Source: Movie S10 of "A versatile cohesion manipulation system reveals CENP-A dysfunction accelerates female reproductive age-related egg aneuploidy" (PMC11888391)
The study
The authors engineered mice in which the meiotic cohesin subunit REC8 carries an FKBP12(F36V)-mClover3 tag, so that it can be imaged or degraded on demand (for example with the drug dTAG-13), and film chromosomes in live oocytes and eggs, with or without other disturbances.

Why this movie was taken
It is one of four conditions in an experiment on the actin cytoskeleton (DMSO, Cytochalasin D, dTAG-13, or both drugs). This is a metaphase II-arrested egg, matured in vitro from an oocyte of a young (6-8 weeks) REC8-FKBP12(F36V)-mClover3 female, treated with Cytochalasin D (5 µg/ml) to disrupt F-actin; the caption lists no dTAG-13. Single panel. Grey is H2B-mScarlet, marking chromatids; spindle and actin are not labelled. Confocal z-stacks were taken; how they are displayed is not stated. 32 frames; the printed clock runs from 0 to 217 min (about 7 min per frame), with 0 the start of imaging, not of treatment. Scale bar 10 µm.

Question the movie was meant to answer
How are the chromatids arranged, and how do they behave over time, in an egg whose F-actin is disrupted?

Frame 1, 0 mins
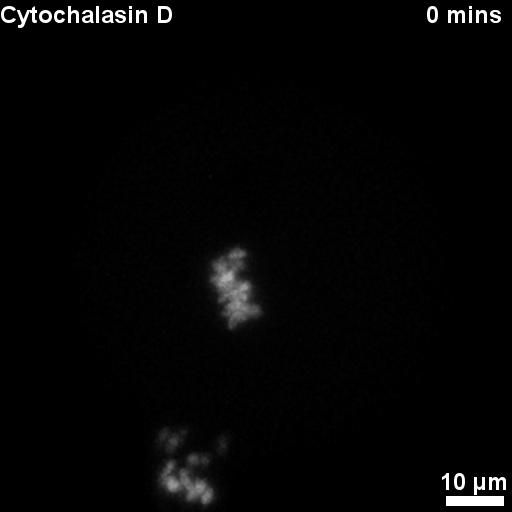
This egg has completed meiosis I and is held at metaphase II by cytostatic factor, which keeps the APC/C inhibited until fertilisation. Each of its 20 chromosomes should be two sister chromatids joined near the centromere by REC8 cohesin, which shugoshin-PP2A protected from separase during anaphase I. Microtubules pull sister kinetochores toward opposite poles, cohesin resists, and the resulting tension holds chromosomes at the spindle equator. F-actin normally keeps the spindle near the cortex and, in other work on mouse oocytes, also permeates the spindle and supports chromosome alignment and kinetochore fibres. Cytochalasin D caps filament barbed ends. Without dTAG-13, REC8 should remain, so this condition asks what losing actin alone does to chromatids still held together.

At the start, the H2B-labelled chromosomes form one compact, slightly ragged plate, about 14 µm long, with arms projecting from its edges and no clearly detached chromatids. The egg is therefore holding a metaphase arrangement, implying a working bipolar spindle, although individual sister pairs cannot be resolved. The plate appears well inside the faint cell outline, possibly because cortical anchoring is weakened, but its depth is unknown. The separate, scattered chromatin clumps at the egg's margin are probably the first polar body's chromosomes.

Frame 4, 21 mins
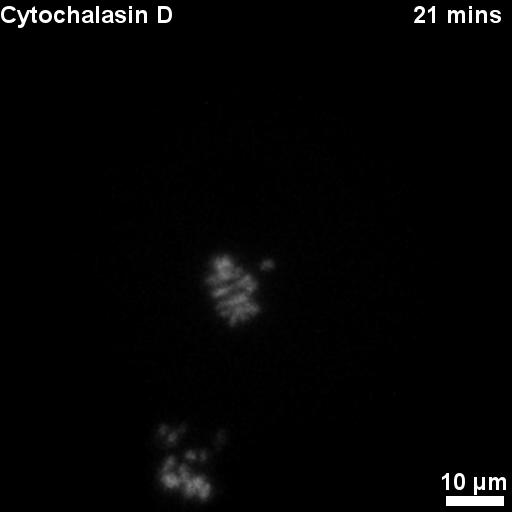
The egg is losing perfect alignment while remaining in metaphase. By 14 min one small H2B-positive body has appeared beside the plate, about 5 µm from its midline, and by 21 min it lies roughly 7 µm out, toward a presumed spindle pole. It is about 2 µm across, so it could be a single chromatid that has lost its sister, or a small intact chromosome pulled poleward by unbalanced attachments. It carries only about 3% as much H2B signal as the plate, which fits either. H2B alone cannot separate these, and the body may have come from another depth.

The remaining chromosomes now resolve into roughly parallel bars crossing the plate, which has become somewhat wider and shorter. They are probably being drawn out along the spindle axis by microtubule pulling, with most sisters still held by REC8, although rotation of the plate could also expose the bars. Two sets have not moved apart, which argues against anaphase. Actin loss may weaken kinetochore fibres, but one stray body does not establish that.

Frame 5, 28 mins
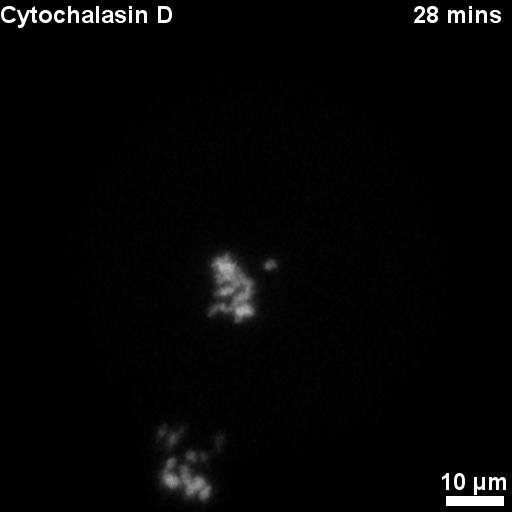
The egg stays in metaphase, and its chromosomes have changed places only modestly in 7 min. The tilted bars are less tidy but still run across part of the plate, a more continuous band lies along the side facing the stray body, and a thin arm about 4 µm long reaches out from the other side. The polar body chromosomes hardly moved, so drift of the whole egg is unlikely. Each third of the plate holds nearly the same share of chromatin as before, within about 5%, so chromosomes have not massed at one end; the whole egg, polar body included, simply reads about a fifth brighter than at 21 min. Single chromosomes or arms are probably shifting as microtubule pulling becomes uneven, or the spindle may be turning slightly as a unit, perhaps more freely without actin anchorage. Neither requires sisters to have separated.

The stray body has stayed out, moving less than 1 µm, and has not congressed back. It is probably held near a pole, but its identity remains open. The main mass is still undivided, with no sign of anaphase.

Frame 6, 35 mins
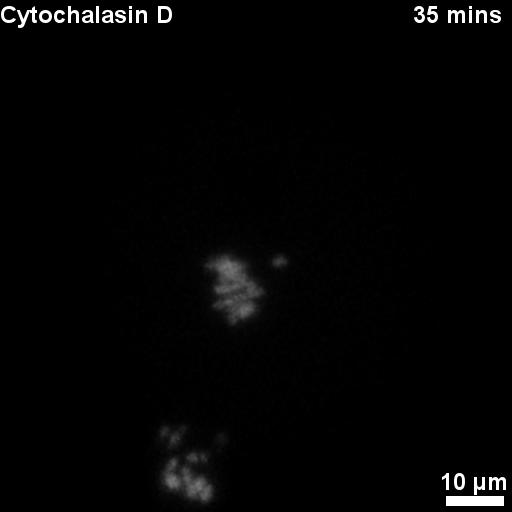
The egg is still in metaphase, and its chromosomes keep their roughly parallel bars across the plate, clearest in its middle, up to about 7 µm long and tilted toward the side where the stray body lies. Mouse chromosomes are telocentric, so bars like these could be bioriented sister pairs, joined at their centromeres with arms trailing along the spindle axis. The pattern has persisted since 21 min while the plate's edges changed, so single chromosomes or arms are probably shifting within a spindle that stays organised, or the spindle is rocking slightly in view. The thin arm seen at 28 min is no longer distinct, and chromatin at one end of the plate now juts away from the stray body, so alignment remains uneven.

The stray body has moved about 1.5 µm farther from the mass, to roughly 9 µm from its midline, while the polar body chromosomes barely moved. It was therefore not simply parked near a pole, as I suggested: it is probably still being pulled poleward, or carried by a turning spindle. No second body has detached.

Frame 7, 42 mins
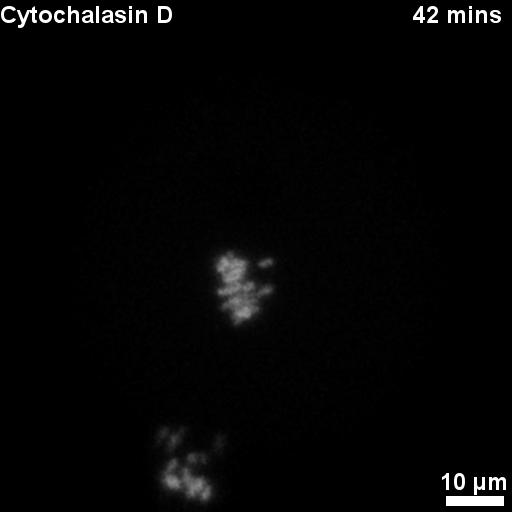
The egg stays in metaphase, but its chromosomes are shifting individually along the spindle axis. The stray body has reversed, moving about 2 µm back toward the plate while the polar body chromosomes hardly moved. The poleward pull I favoured at 35 min was therefore not sustained. The body now looks like a short rod about 2.5 µm long, tilted like the bars in the plate, as expected if microtubules still hold it. It could be an intact chromosome recongressing or a single chromatid oscillating; a turning spindle could also shorten the apparent gap.

A second rod now juts from the middle of the plate on the same side, joined to it only by faint chromatin. It may be an arm, a misaligned chromosome or a chromatid starting to leave. Chromatin elsewhere has regrouped into a rounded cluster at one end and bars at the other, joined by a narrower region. No matching set has moved the opposite way, so this is uneven alignment rather than anaphase.

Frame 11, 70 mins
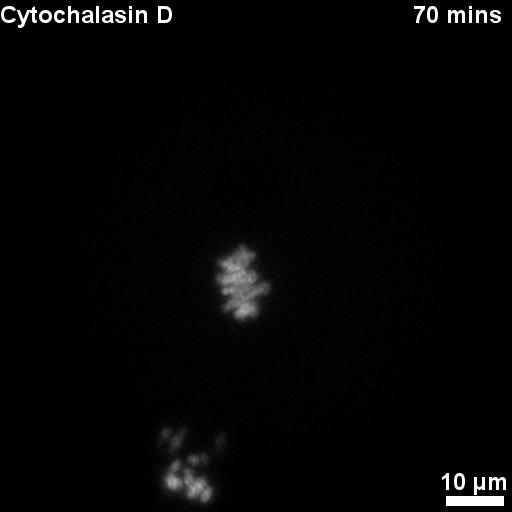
The egg has gathered its chromosomes back into one metaphase plate, so the early misalignment was reversible. The stray body was no longer separate by 49 min. A bar then jutted from the plate close to where it had been, and that side was drawn in by 63 min, suggesting that the body rejoined, although it could have left the imaged depth. The plate was at its broadest, nearly 10 µm, at 49-56 min and narrowed again by 63 min. The second rod still projected at 49 min, then became continuous with an oblique bar whose tip protrudes at 70 min. It now looks more like part of an aligned chromosome than a departing chromatid.

Rejoining does not reveal what the body was. An intact chromosome could have regained balanced attachments, but in mouse eggs with reduced REC8 single chromatids also return to the equator: about 62% of misaligned ones in controls and 31% after Cytochalasin D (PMC9858517). The plate is about 13 µm long, close to its starting length, and unsplit. Despite Cytochalasin D, microtubules are evidently still able to align the chromosomes, with cohesion probably largely intact.

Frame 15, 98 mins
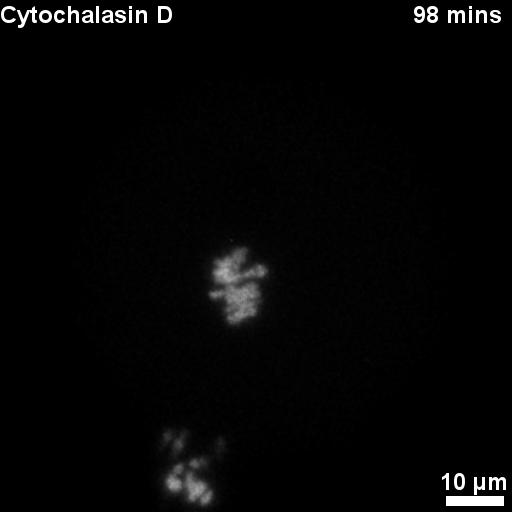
The egg's chromosomes have slipped out of alignment again, so the recovery at 70 min was temporary. The plate was still a stack of tilted bars at 77 and 84 min, but by 91 min a rod about 3 µm long stood clear on the opposite side from the early stray body. At 98 min chromatin links it to the plate again, while its tip remains out. Meanwhile a knob on the other side has become the end of a stalk about 5 µm long.

Excursions toward both presumed poles suggest intermittently unbalanced microtubule pulling. Actin loss could contribute by leaving kinetochore fibres less stable, but it is not required: a DMSO egg from the same study, with its actin undisturbed, shows bodies leaving its plate and returning in the same way. The rod may be a whole chromosome or a chromatid; its link could be a stretched arm or simply overlap. The two projections lie at different levels, so they are not clearly sisters.

A cleft now partly separates two clusters along the plate's length, rather than splitting it poleward as in anaphase. Most chromatin stays central, consistent with largely retained cohesion.

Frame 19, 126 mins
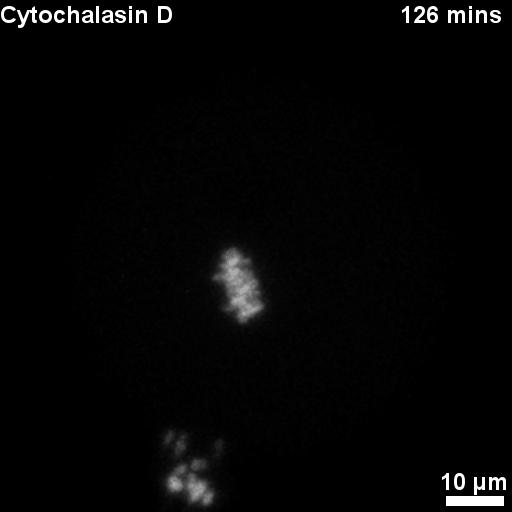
The egg has drawn its chromosomes back into a single plate, its second recovery from misalignment. The stalk and knob shortened through 105 and 112 min and merged into the plate by 126 min. The rod on the opposite side was no longer distinct at its old level by 105 min, and the cleft closed by about 112 min. Another arm jutted from the far end at 112 min but was largely drawn in by 119 min, so chromosomes kept shifting while the plate tightened.

At 126 min the plate is about 14 µm long and 7 µm wide, with only short projections. Its long axis has tilted by about 10° since 98 min while the polar body chromosomes stayed put, so the spindle probably turned a little, which could also hide some projections.

Repeated return from both sides shows that attachments are still being corrected and that nothing has escaped for good. It does not prove that every sister pair is still joined, since single chromatids can realign too. Actin disruption has not prevented realignment. Of two DMSO eggs from the same study, one keeps a compact plate for 300 min and the other sheds bodies and regains them, so these reversible excursions cannot be credited to actin loss.

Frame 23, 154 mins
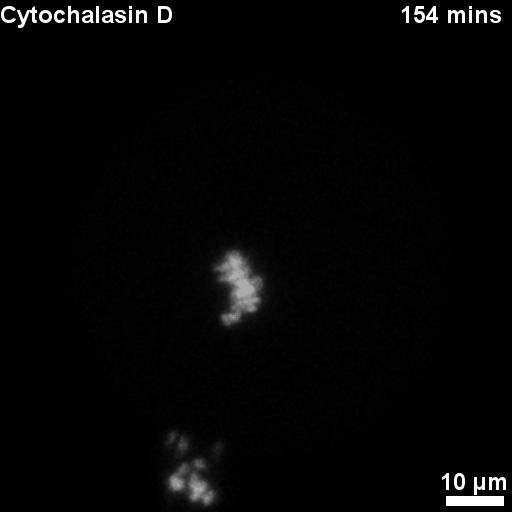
The egg is still in metaphase but is losing alignment for the third time, now through bending of the plate as well as shifts of single chromosomes. By 133 min a notch had opened on one side of the plate. By 140 min the chromosomes at the end nearest the polar body were shifting toward that same side, and by 147 min they formed a tail. At 154 min both ends lie to that side and the middle bulges the other way. The polar body chromosomes stayed almost still, so this is not whole-egg drift.

Microtubule forces probably differ along the plate, although a turning spindle could show a flat plate as curved. The tail now ends in a rod about 3 µm long, joined by a narrow strand of chromatin. It extended no farther after 147 min and has no clear partner opposite, so it could be a misaligned chromosome or a leaving chromatid. The other chromatin remains one mass about 13 µm long, consistent with cohesion largely holding.

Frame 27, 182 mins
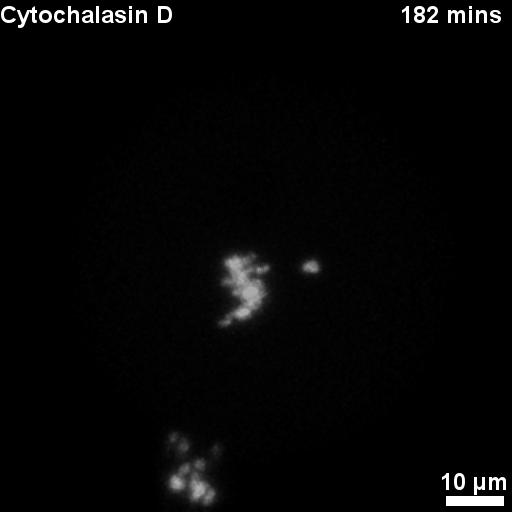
The egg has now lost one chromosome or chromatid from its plate, in the largest excursion so far, while the rest stays in metaphase. An arm on the bulging side was short at 168 min. By 175 min it carried a ring-like body on a stalk, and at 182 min the body lies free, about 12 µm from the plate's centre. It covered roughly 6 µm in the last 7 min, nearly 1 µm/min, while the polar body chromosomes stayed still; chromosomes in mouse anaphase II move poleward at only about 0.25-0.3 µm/min (PMC2664963). Microtubules are probably pulling it toward a pole after its opposing attachment failed. The rod left at the plate could be another displaced chromosome or an arm.

The body is about 3 by 2.5 µm, faintly two-lobed, and carries about twice the H2B signal of the early stray body. That leans toward an intact pair attached to one pole, though mouse chromosomes differ enough in size that a large single chromatid is not excluded. The tail at the plate's other end points the opposite way and thins but stays joined; it is not clearly the body's sister. The remaining chromatin is undivided, so this is not synchronous anaphase, and cohesion probably persists in most pairs.

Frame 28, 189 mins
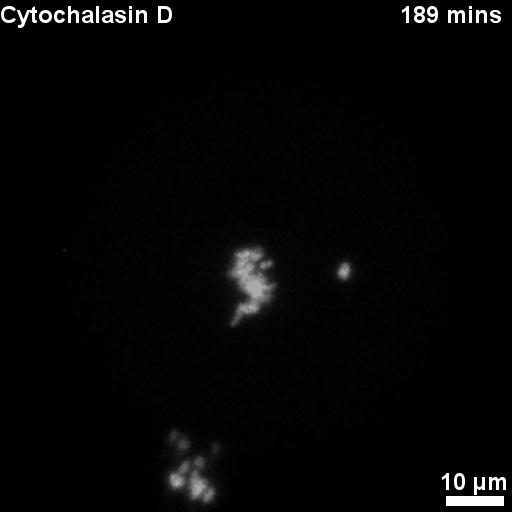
The egg's detached chromosome or chromatid is still moving away, while the others stay in metaphase. It covered another 5 to 6 µm in 7 min, about 0.8 µm/min and close to its earlier pace, and now lies about 16 µm from the plate's midline, with the polar body chromosomes almost still. Mouse metaphase II spindles average about 30 µm long (PMC4728387), so a pole is expected about 15 µm from the plate. In a dTAG-13-treated egg from the same study, detached bodies settle about 14 to 18 µm from the plate on both sides. Poleward pulling can therefore explain the whole journey, and the body has probably reached the neighbourhood of a pole, although no pole is labelled here. Its long axis has turned across its path, and it still looks compact and perhaps two-lobed, so a joined pair remains possible.

The plate has shifted about 1 µm the same way. The rod beside it is now nearly separate but has barely moved outward, and the opposite tail stays joined, swinging closer to the plate's axis. No second escape or matching poleward set appears, which still argues against anaphase or wholesale cohesion loss.

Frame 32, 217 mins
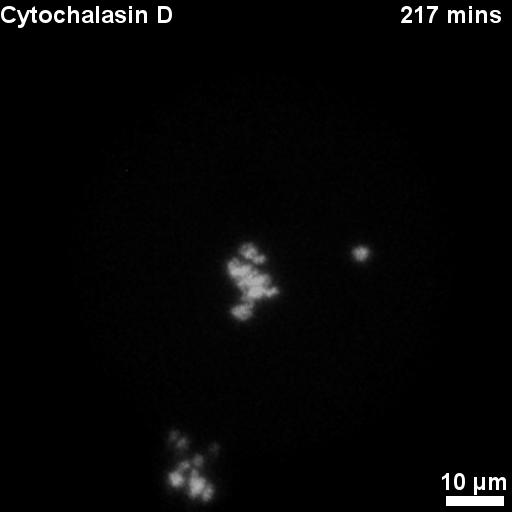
The egg ends the movie still in metaphase, with its plate fragmenting along its length and one chromosome or chromatid lost from it for at least 35 min. That body slowed from about 0.8 µm/min to roughly 0.25 until 203 min, then gained no further distance, holding about 19 µm from the plate's midline. Sustained pulling has evidently ended, probably because it lies at or slightly beyond a pole, and it shows no return. It could still be a joined pair.

A second rod stood clear on the same side at 196 and 203 min, but by 210 min it had probably rejoined a cluster at the plate's end, so displacement remained reversible for some chromosomes. The tail retracted into a compact clump, which by 217 min hangs from the plate by a narrow neck. A cleft isolates the opposite cluster, and an arm juts from the middle.

Chromatin still spans about 13 µm without two poleward sets, consistent with mostly retained cohesion but unstable alignment. Neither of two DMSO eggs from the same study loses a body this far or this long: one keeps its plate and the other regains everything it sheds. Failure to recover the body may therefore reflect actin loss, as lower realignment after Cytochalasin D does in REC8-depleted eggs (PMC9858517), but one egg cannot prove it.

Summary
This egg is arrested in metaphase II, with microtubules pulling sister chromatids toward opposite poles while REC8 cohesin should hold them together. Opposed pulling normally keeps chromosomes at the spindle equator. With F-actin disrupted, the egg kept a recognisable plate about 13-14 µm long, but its alignment came and went. A small body left the plate by 14 min, reached about 9 µm out at 35 min, then reversed and was no longer separate by 49 min; the plate had regrouped by 70 min. Rods and stalks protruded on both sides at 91-98 min and were drawn in by 126 min. The plate then bent from 133 min. By 182 min one chromosome or chromatid had detached, moving at 0.8-0.9 µm/min, about three times the pace of anaphase II chromosomes (PMC2664963). It slowed after 189 min and stopped about 19 µm away, while clusters partly separated along the plate by 217 min. No two chromatin sets moved apart, so anaphase did not occur. Attachment balance was probably unstable, with most cohesion retained.

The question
Partly answered. In this Cytochalasin D-treated egg, most chromatids stay together in one uneven plate, whose members make repeated, mostly reversible excursions along the presumed spindle axis. Frames at 0, 70 and 126 min show the compact plate; 14-42 and 91-98 min show reversible displacement; 175-217 min show the escape without return and the fragmenting plate. Wholesale scattering, as in the egg given both drugs, is not seen, which suggests that actin disruption alone does not release most cohesion in this egg. H2B cannot show whether the escaped body is a chromatid or a joined pair; in earlier fixed-egg work, 12 of 25 young eggs in Cytochalasin D had at least two separated chromatids, against 2 of 20 in DMSO (PMC9858517). The matched DMSO egg keeps a compact plate for 300 min, but a second DMSO egg from the same study sheds bodies 5-9 µm from its plate and regains them all. Reversible excursions therefore do not need actin loss. The long escape without return sets this egg apart from both, but one egg cannot prove the cause.

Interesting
1. The early stray body held about 3% as much H2B signal as the plate and returned; the late one held about 6% and did not. The first may have been a single chromatid or small chromosome and the second a joined pair or large chromosome. The twofold difference is clear, but confidence in the identities is low because chromosomes vary in size. Labelling kinetochores and counting them on each body would decide.

2. The escaped body stops about 19 µm from the plate, a little beyond the 15 µm expected for half a mouse metaphase II spindle (PMC4728387) and close to the 14-18 µm at which bodies settle in the dTAG-13 egg. It probably lies at or just past a pole. Both bodies that travelled farthest left toward this side, and by 217 min the plate had moved roughly 2 µm that way relative to the polar body chromosomes, so this pole may pull harder; confidence in that is low, since a rod also left briefly on the other side. Imaging tubulin and a pole marker across eggs would test both ideas.

3. The plate lies about 5 µm from the middle of the egg's outline, whereas in the one DMSO egg whose outline is visible it lies about 20 µm off centre, near the edge. Metaphase II spindles are normally held beside the cortex with the help of actin (PMC8448345), so lost anchorage could have let this one drift inward before filming. Distance from the polar body is no guide, since it is about 32-36 µm in DMSO eggs and 34 µm here. Confidence is moderate to low, because the plate may lie beneath cortex above or below. Three-dimensional membrane imaging from drug addition, then washout, would tell.

